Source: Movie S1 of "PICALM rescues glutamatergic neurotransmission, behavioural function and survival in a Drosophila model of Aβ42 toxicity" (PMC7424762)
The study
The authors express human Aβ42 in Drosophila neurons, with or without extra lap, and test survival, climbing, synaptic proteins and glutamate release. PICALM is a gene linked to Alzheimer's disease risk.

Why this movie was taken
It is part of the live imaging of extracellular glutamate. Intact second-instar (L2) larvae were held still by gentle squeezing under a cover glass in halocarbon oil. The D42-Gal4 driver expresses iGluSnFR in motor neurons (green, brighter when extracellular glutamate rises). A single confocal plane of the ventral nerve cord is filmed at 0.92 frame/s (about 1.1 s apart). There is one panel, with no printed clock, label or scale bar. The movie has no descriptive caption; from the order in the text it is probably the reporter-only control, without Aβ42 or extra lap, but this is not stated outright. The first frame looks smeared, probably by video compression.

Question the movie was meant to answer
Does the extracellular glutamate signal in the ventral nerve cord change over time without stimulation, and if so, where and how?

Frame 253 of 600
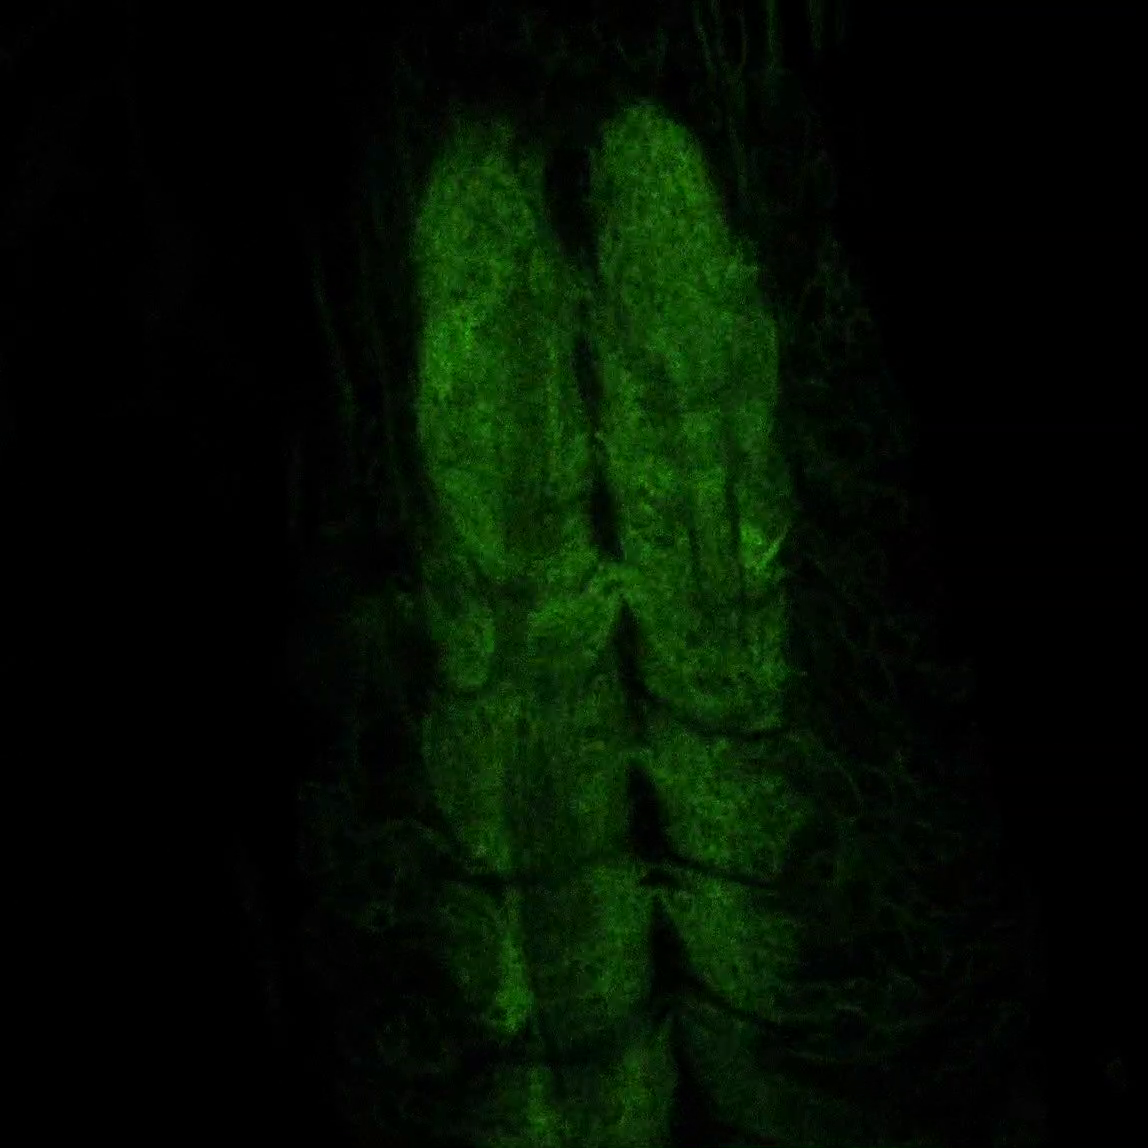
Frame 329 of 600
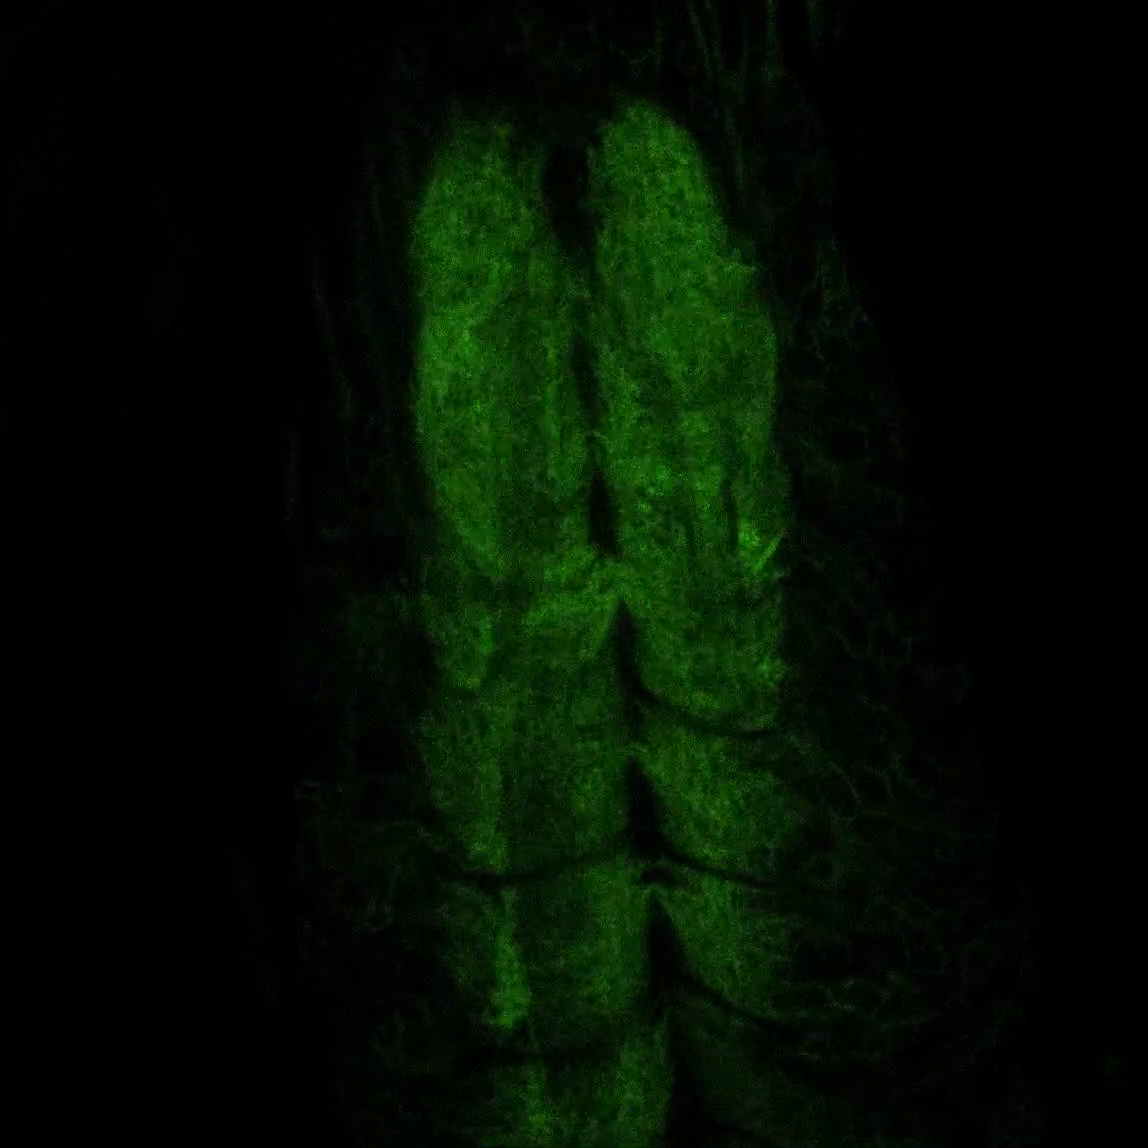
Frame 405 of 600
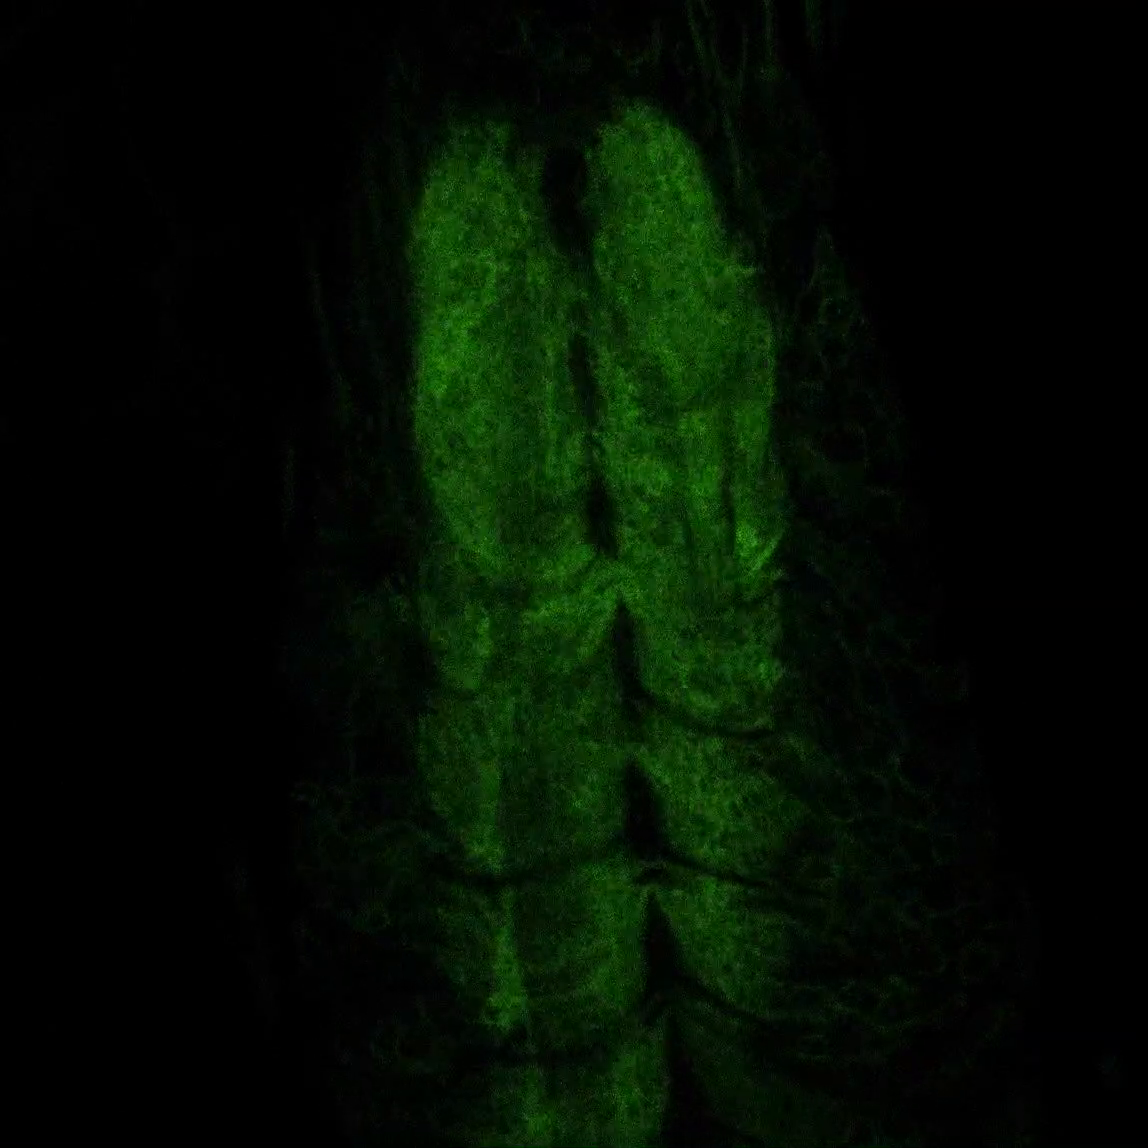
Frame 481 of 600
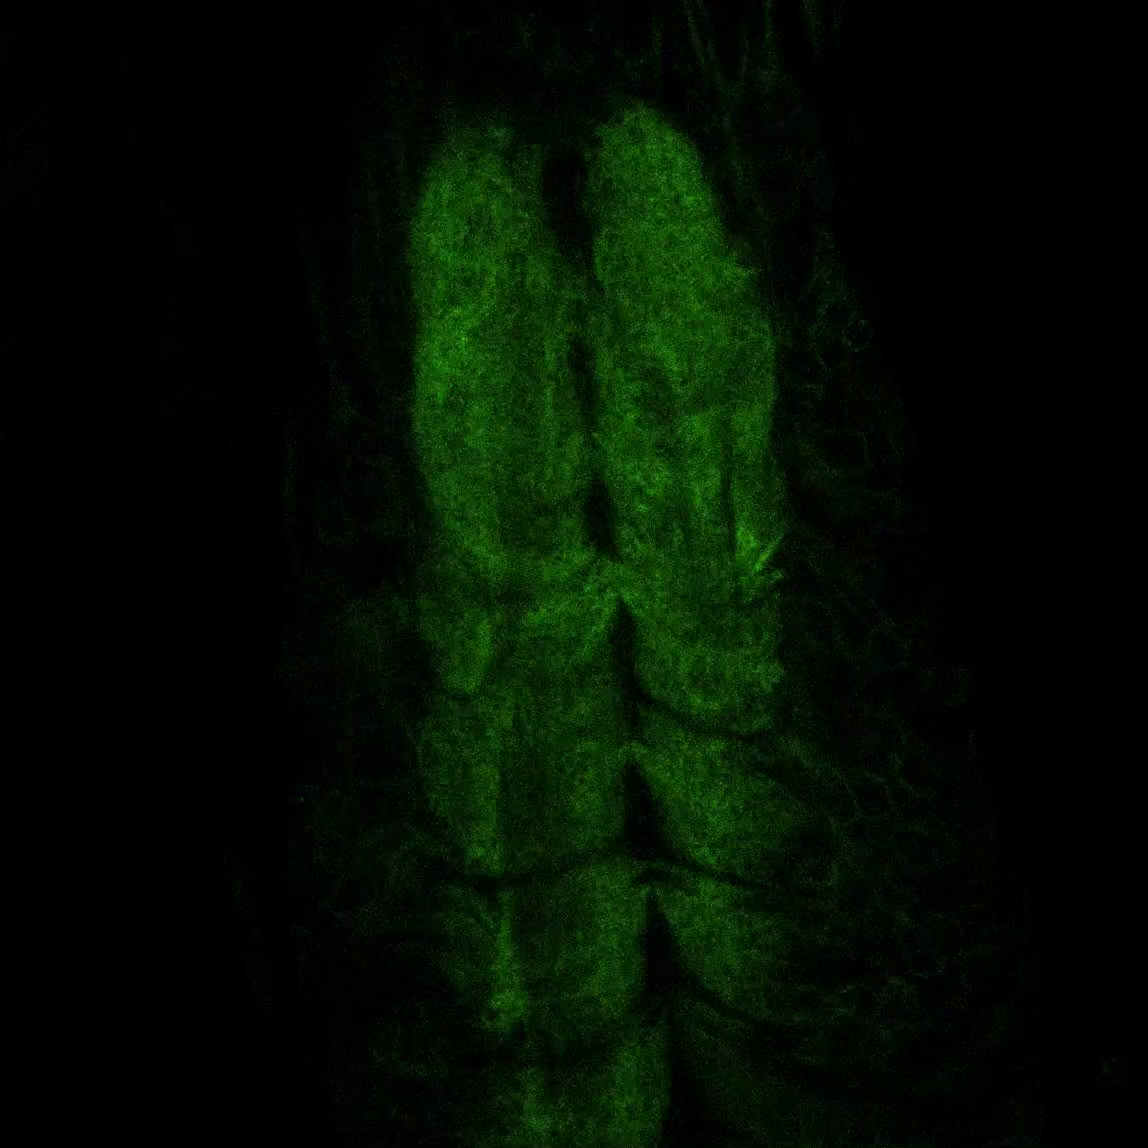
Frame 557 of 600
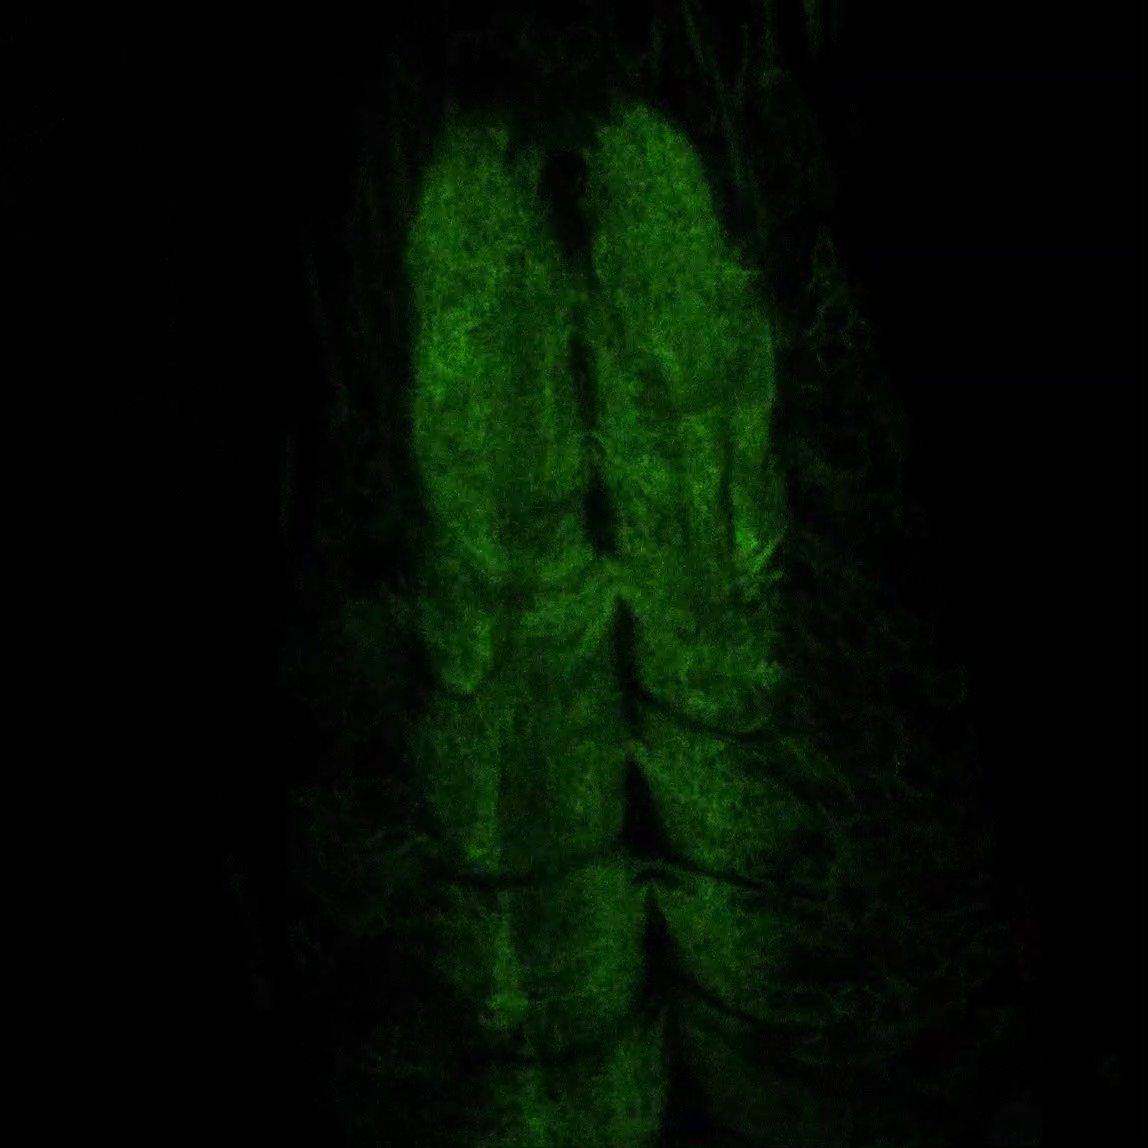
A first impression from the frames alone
A spontaneous glutamate signal travels segment by segment over about 8 s while the cord stays almost still. Seen: both sides of the rounded end brighten by 3-8%. The tip peaks first, the neuropil near the arch 2-3 s later, the first segment beyond it after about 6 s and the next after about 8 s. The cord hardly moves sideways. Known: crawling contractions take about 1 s and forward calcium waves in isolated cords about 11 s (PMC4637366). Inference: motor-neuron membranes in an intact but held larva receive glutamate in a slow sequence like fictive crawling, perhaps because restraint removes normal movement feedback. The background does not predict an ordered, travelling signal.

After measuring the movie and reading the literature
One glutamate wave travels along larval cord
In a gently squeezed fly larva, 1 of the 3 complete bursts of glutamate signal in this movie clearly swept from the rounded end of the nerve cord to the far visible segments in about 9 to 10 seconds, a kind of wave the source paper already mentions and at a pace known from isolated nerve cords.

What cannot be tested comes first. The movie has one channel, so a small axial movement cannot be excluded outright, and no movie compares held with free larvae. The claim about restraint is therefore untested.

The first reader saw a brightening pass from the rounded end of the cord into the segments beyond the arch. It is there. Both sides of the tip reach half-rise at about frame 365.5, the neuropil near the arch at 366.5, one segment further at 368.4, and the last measured segment at about 370-371; peaks run from 368 to 376-377. Peak time rises with position on both sides (rho 0.90 and 0.92). With a segment pitch read by eye, the pace is roughly 1.1-2.0 s per segment. The progression is graded: neighbouring segments are not cleanly separated on either side, so "segment by segment" is too strong.

The change is a brightening, not a displacement: gain explains 34% of it, shift and blur terms under 0.5%. Event-free windows never gave such an order, 0 of 17 and 0 of 149. One result speaks against a perfectly clean signal: the dim tissue around the neuropil also rose 2.0%, more than at any other key frame.

Travelling events are a minority. In Movie 1, 1 of 3 complete events is clearly ordered; event 173 passes only under whole-movie registration. Movie 2 gave 8 of 27 forward and 3 reverse, Movie 3 gave 7 of 26 forward, and Movie 4 gave 0 of 18 forward and 1 reverse. Movies 2 and 4 move strongly, and there is one larva per genotype.

The best explanation is a forward fictive-crawling-like wave in the motor circuit, seen through glutamate at D42 neuron membranes. Forward calcium waves in isolated cords take 1.6±0.4 s per segment and 10.9±6.0 s in all, about ten times slower than crawling, and distal synchronous activity without a wave is described too. The releasing cells, the motor-circuit cause and the role of lost feedback are untested here; feedback is only a published suggestion. That the rounded end is posterior is inferred.

The source paper already says that waves were occasionally seen along the anterior-posterior axis, similar to earlier ones, and cites this movie. Figure 2, the figure of this experiment, identifies it as the reporter-only control and plots single-region traces, amplitudes and event numbers only. The probable earlier report could not be opened. What is added is a delay for one event and a count of ordered against unordered events: real, expected and of low novelty.

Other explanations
1. Movement or focus change carried by a body contraction, about 10%. For: surround rise of 2.0%; lateral shift of about 1 px from about frame 382 with edge-type differences at 385; no red channel. Against: shift and focus terms explain 0.1% and 0.3% of the change at 367-371, gain 34%; order survives registration. Event 25 is less clean: gain 11.5%, y-shift 7%.
2. Codec artefact, about 2%. Against: onset, peak and decay lie between key frames 361 and 391; other key frames change the neuropil by -1.2 to +0.3%, apart from -2.4% at 390 during the decay.
3. Nearly synchronous release with locally different kinetics, about 6%. For: small delay within the rounded part and unclear steps between segments 1-3. Against: half-rise is delayed too.
4. pH or intrinsic fluorescence change, about 2%: untested.

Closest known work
PMC7424762 (opened; source): same movie, states A-P waves. Left as new: only the delay and direction measured for this event, and the counts of ordered against unordered events.
PMC4637366, Pulver et al. 2015 (opened, passages; nearest outside paper): isolated larval CNS, calcium; forward waves 10.9±6.0 s, 1.6±0.4 s per segment; backward 0.7±0.2 s per segment; about 10 times slower than crawling. Same pace; differs in glutamate, not calcium, and intact squeezed L2.
PMC11965661 (opened, passages): full VNC activity mean 6.80 s in L1 and 8.31 s in L3 in dissected larvae, against body waves 1.97 and 1.19 s.
PMC4829418 (opened, passages): fictive waves; lost proprioceptive feedback suggested as a cause of slow fictive crawling; glutamatergic premotor inhibitors.
PMC5348542 (opened, passages): astrocyte calcium; the returned passages mention no iGluSnFR recording.
PMC4124900, Stork et al. 2014 (not in open collection): probably reference 50, by recall; unchecked.

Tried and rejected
Codec, duplicate frames and bleaching as cause. Lateral motion and focus as main cause. Sharpness measure unusable, dominated by codec spikes. "Every event travels" rejected: 1 of 3 in Movie 1, 8 of 27, 7 of 26 and 0 of 18 in Movies 2-4. My earlier view that the surround rise was largely codec rejected. Eye-picked repeats replaced by automatic ones. Reverse events: Movie 4 event 36 did not hold after registration (35: slope 0.00), event 54 did; Movie 2 has 26, 53 and 221, possible backward waves but with strong motion. Whole-movie registration of Movie 2 failed; one analysis run returned nothing and was repeated on binned data. Five searches aimed at larval glutamate-imaging work found no other larval VNC iGluSnFR wave paper in the open collection; weak evidence of absence.

